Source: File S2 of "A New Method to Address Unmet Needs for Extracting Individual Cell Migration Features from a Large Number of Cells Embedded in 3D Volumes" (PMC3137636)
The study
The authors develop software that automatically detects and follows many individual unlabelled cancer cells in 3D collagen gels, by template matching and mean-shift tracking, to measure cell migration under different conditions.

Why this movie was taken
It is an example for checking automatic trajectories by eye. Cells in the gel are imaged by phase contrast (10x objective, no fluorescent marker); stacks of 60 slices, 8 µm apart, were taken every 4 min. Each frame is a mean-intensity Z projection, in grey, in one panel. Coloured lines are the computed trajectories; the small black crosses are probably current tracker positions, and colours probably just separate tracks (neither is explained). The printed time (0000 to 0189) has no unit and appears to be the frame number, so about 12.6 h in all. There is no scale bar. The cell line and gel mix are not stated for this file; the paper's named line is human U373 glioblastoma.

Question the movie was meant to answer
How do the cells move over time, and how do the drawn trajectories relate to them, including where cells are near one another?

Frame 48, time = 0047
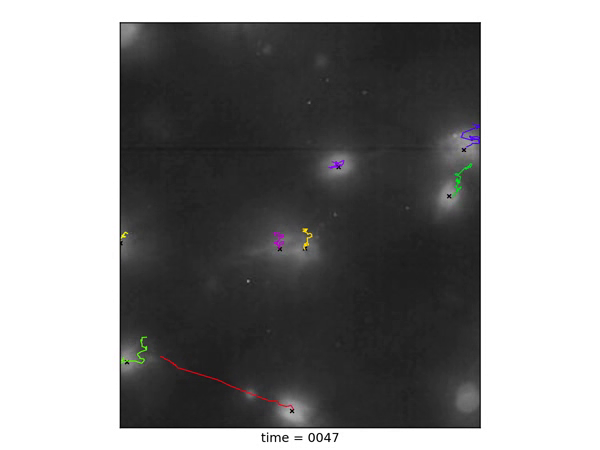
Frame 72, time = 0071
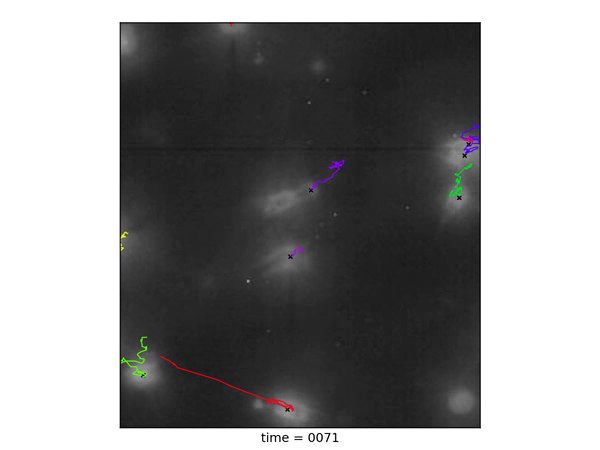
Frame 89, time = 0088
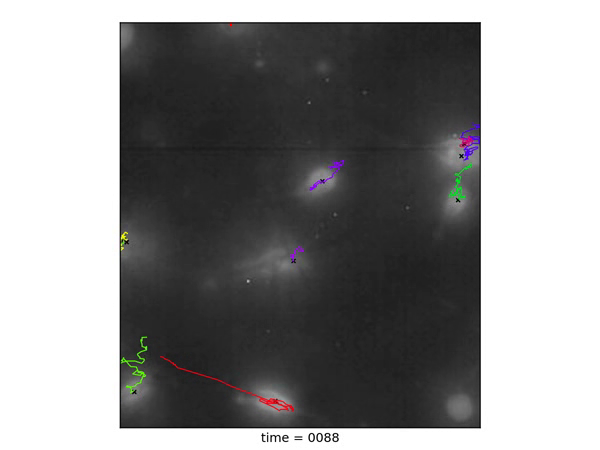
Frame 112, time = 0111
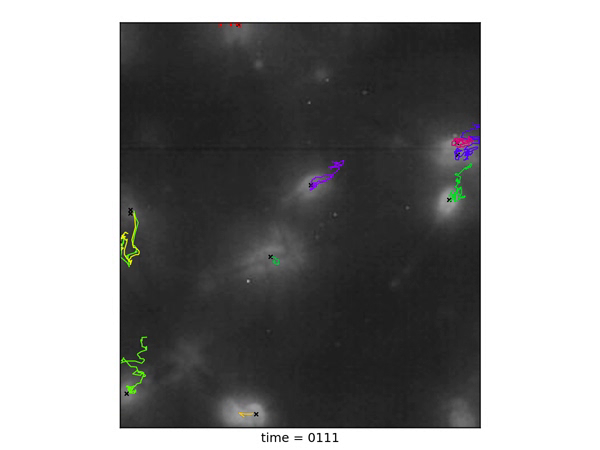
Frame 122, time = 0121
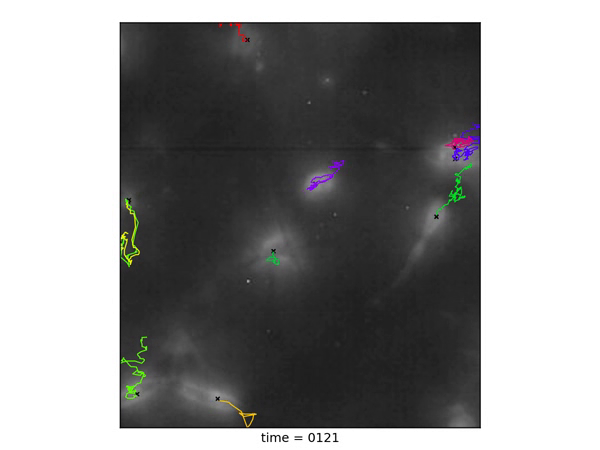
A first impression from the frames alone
A nearly stationary cell probes repeatedly along one bearing before invading along it. Seen: the lower right-edge cell puts out a short process by 0047, a thin one at 0055-0063 that fades, another at 0088 and a longer one from 0096, while its body only jitters. By 0116 the body slides along the same general bearing. Known: invasion can require a protrusion to gain stable grip before actomyosin moves the bulk. Inference: successive probes may recruit or align fibres until one holds, a ratchet-like priming of the path; a pre-existing gap or fibre bundle would also explain the repeated direction.

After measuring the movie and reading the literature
Cell repeatedly extends one arm before moving that way
One cancer cell in a collagen gel put out a thin arm about six times over five hours, always in nearly the same direction, while its body made little headway, and then its body moved that way; whether the earlier arms prepared the path was not testable.

This is one cell, and the test that matters most for the first reader's idea, whether the collagen becomes aligned, cannot be run: fibres are not resolved in this mean projection and depth is lost. A test of prediction in other cells gave only one usable neighbour, and it did not follow the rule: its upper-right arm was followed by movement to the lower left.

What is seen is clear. At the right of the field a cell sends out a thin process toward the lower left, loses it, and sends it out again. With a start and an end threshold there are six episodes from frame 34 until the body moves at about frame 114; five are also found by a second detector fixed to the image. A simple cut-off gives seven to ten, so the count is approximate. Episode bearings run from 114 to 122 degrees, and control sectors gave 0 of 94 frames. The body then travels 136 pixels at 119 degrees, after a swelling appears in the arm. Loss of the arm may be retraction or defocus.

Several measurements go against the priming story. The bearing is narrow from the first clear pulse. The cell had already moved about 20 pixels at about 130 degrees before any pulse, although early tracking is disturbed by a neighbour. Successive arms do not re-use one line: they shift sideways with the body by up to 6 pixels (r = 0.90). That also counts against a single narrow fixed track, unless the gel moves with the cell. Other measurements go against a tidy account of any kind: the body shifts 4-11 pixels while 'stationary', one early forward step points 144 degrees, and the apparent growth in reach rests on a noisy measure.

The most economical reading is a persistent leading front that extends and withdraws before the body follows; its cause is untested. S2 is a crop of S3, which let me look past the right edge: no other narrow arm was found there, but the upper sector is masked and S3 is coarse. S3 is the same cell, so independent repeats are 0 in five movies opened.

The source paper uses the movie only to check tracking (figures). The closest opened paper, PMC5293275, describes glioma leading processes that extend and retract while defining the path before the body follows; PMC4589685 reports protrusions kept on one axis for 12 h in collagen. What remains new is a description of one cell.

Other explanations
1. Ratchet-like priming of one path (about 7%). For: maximum reach tends to grow over episodes (noisy). Against: bearing fixed from the first clear pulse; some travel before it; successive arms are displaced by up to 6 px rather than re-using one line. No matrix data, so not excluded.
2. Pre-existing gap or fibre bundle (about 12% as sole cause). For: narrow bearing, straight later path. Against: sideways shift of the arm with the body, unless the gel moves too or the whole region is aligned. The centre cell uses another axis, so alignment would have to be local.
3. Repulsion or separation from the touching neighbour above (about 8%). For: neighbour at about 270-300 deg, roughly opposite the arm, in contact at the start. Against: the main movement waits until about f114 with the neighbour still close; no division seen.
4. Other arms hidden (as a reason the one-direction claim fails, about 10%, overlaps with the others). S3 shows no narrow arm at about 320-60 deg, but it is coarse, has weak broad signals near 75 and 165 deg, and 230-315 deg is masked by the neighbour. Arms along z cannot be seen.
5. Artefact (<2%). The arm has a bright tip and is later entered by the body.

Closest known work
Nearest opened: PMC5293275 (keyword passages), a glioma model paper that reports from Beadle et al. that a leading process retracts, extends and branches 'as the moving cell defines the migration pathway', then swells, and the body follows in hourglass form. Same: extend/retract before body advance, swelling. Differs: brain tissue, minutes, branching.
PMC4589685 (keyword passages opened): HT-1080 cells in 1 mg/ml collagen keep most protrusions on the original elongation axis over 12 h; fibre topography guides protrusions. Same: repeated protrusions on one axis. Differs: population data, no pause-then-move sequence in the passages read.
Abstract only: PMC5662575 (individual protrusions guided by local fibres); PMC11082118, PMC6345402 (glioma motor-clutch migration). PMC4255204 and PMC4046187 could not be opened.
Left as new: only the per-episode description of one cell, i.e. about six near-parallel episodes over 5 h that shift with the body before it advances.

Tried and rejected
- Rhythm of body jitter: peaks at 17 and 13.6 frames, too few cycles.
- Seven pulses: withdrawn, threshold-dependent.
- Successive arms on one fixed image line: not supported.
- Steady growth of reach: only the maxima suggest it; single-frame lengths unreliable.
- Centre cell as a repeat: arms at about 145 and 340 deg, but its upper-right arm at f36-48 was followed by lower-left movement, and the body shuttled.
- Red cell: measurement contaminated by neighbour and edge.
- S3 lower cell: faint fan of several arms, then slow movement lower left; too faint to count.
- S5-S7: centred on the cell, displacement not measured; S6 shows changing arm directions.

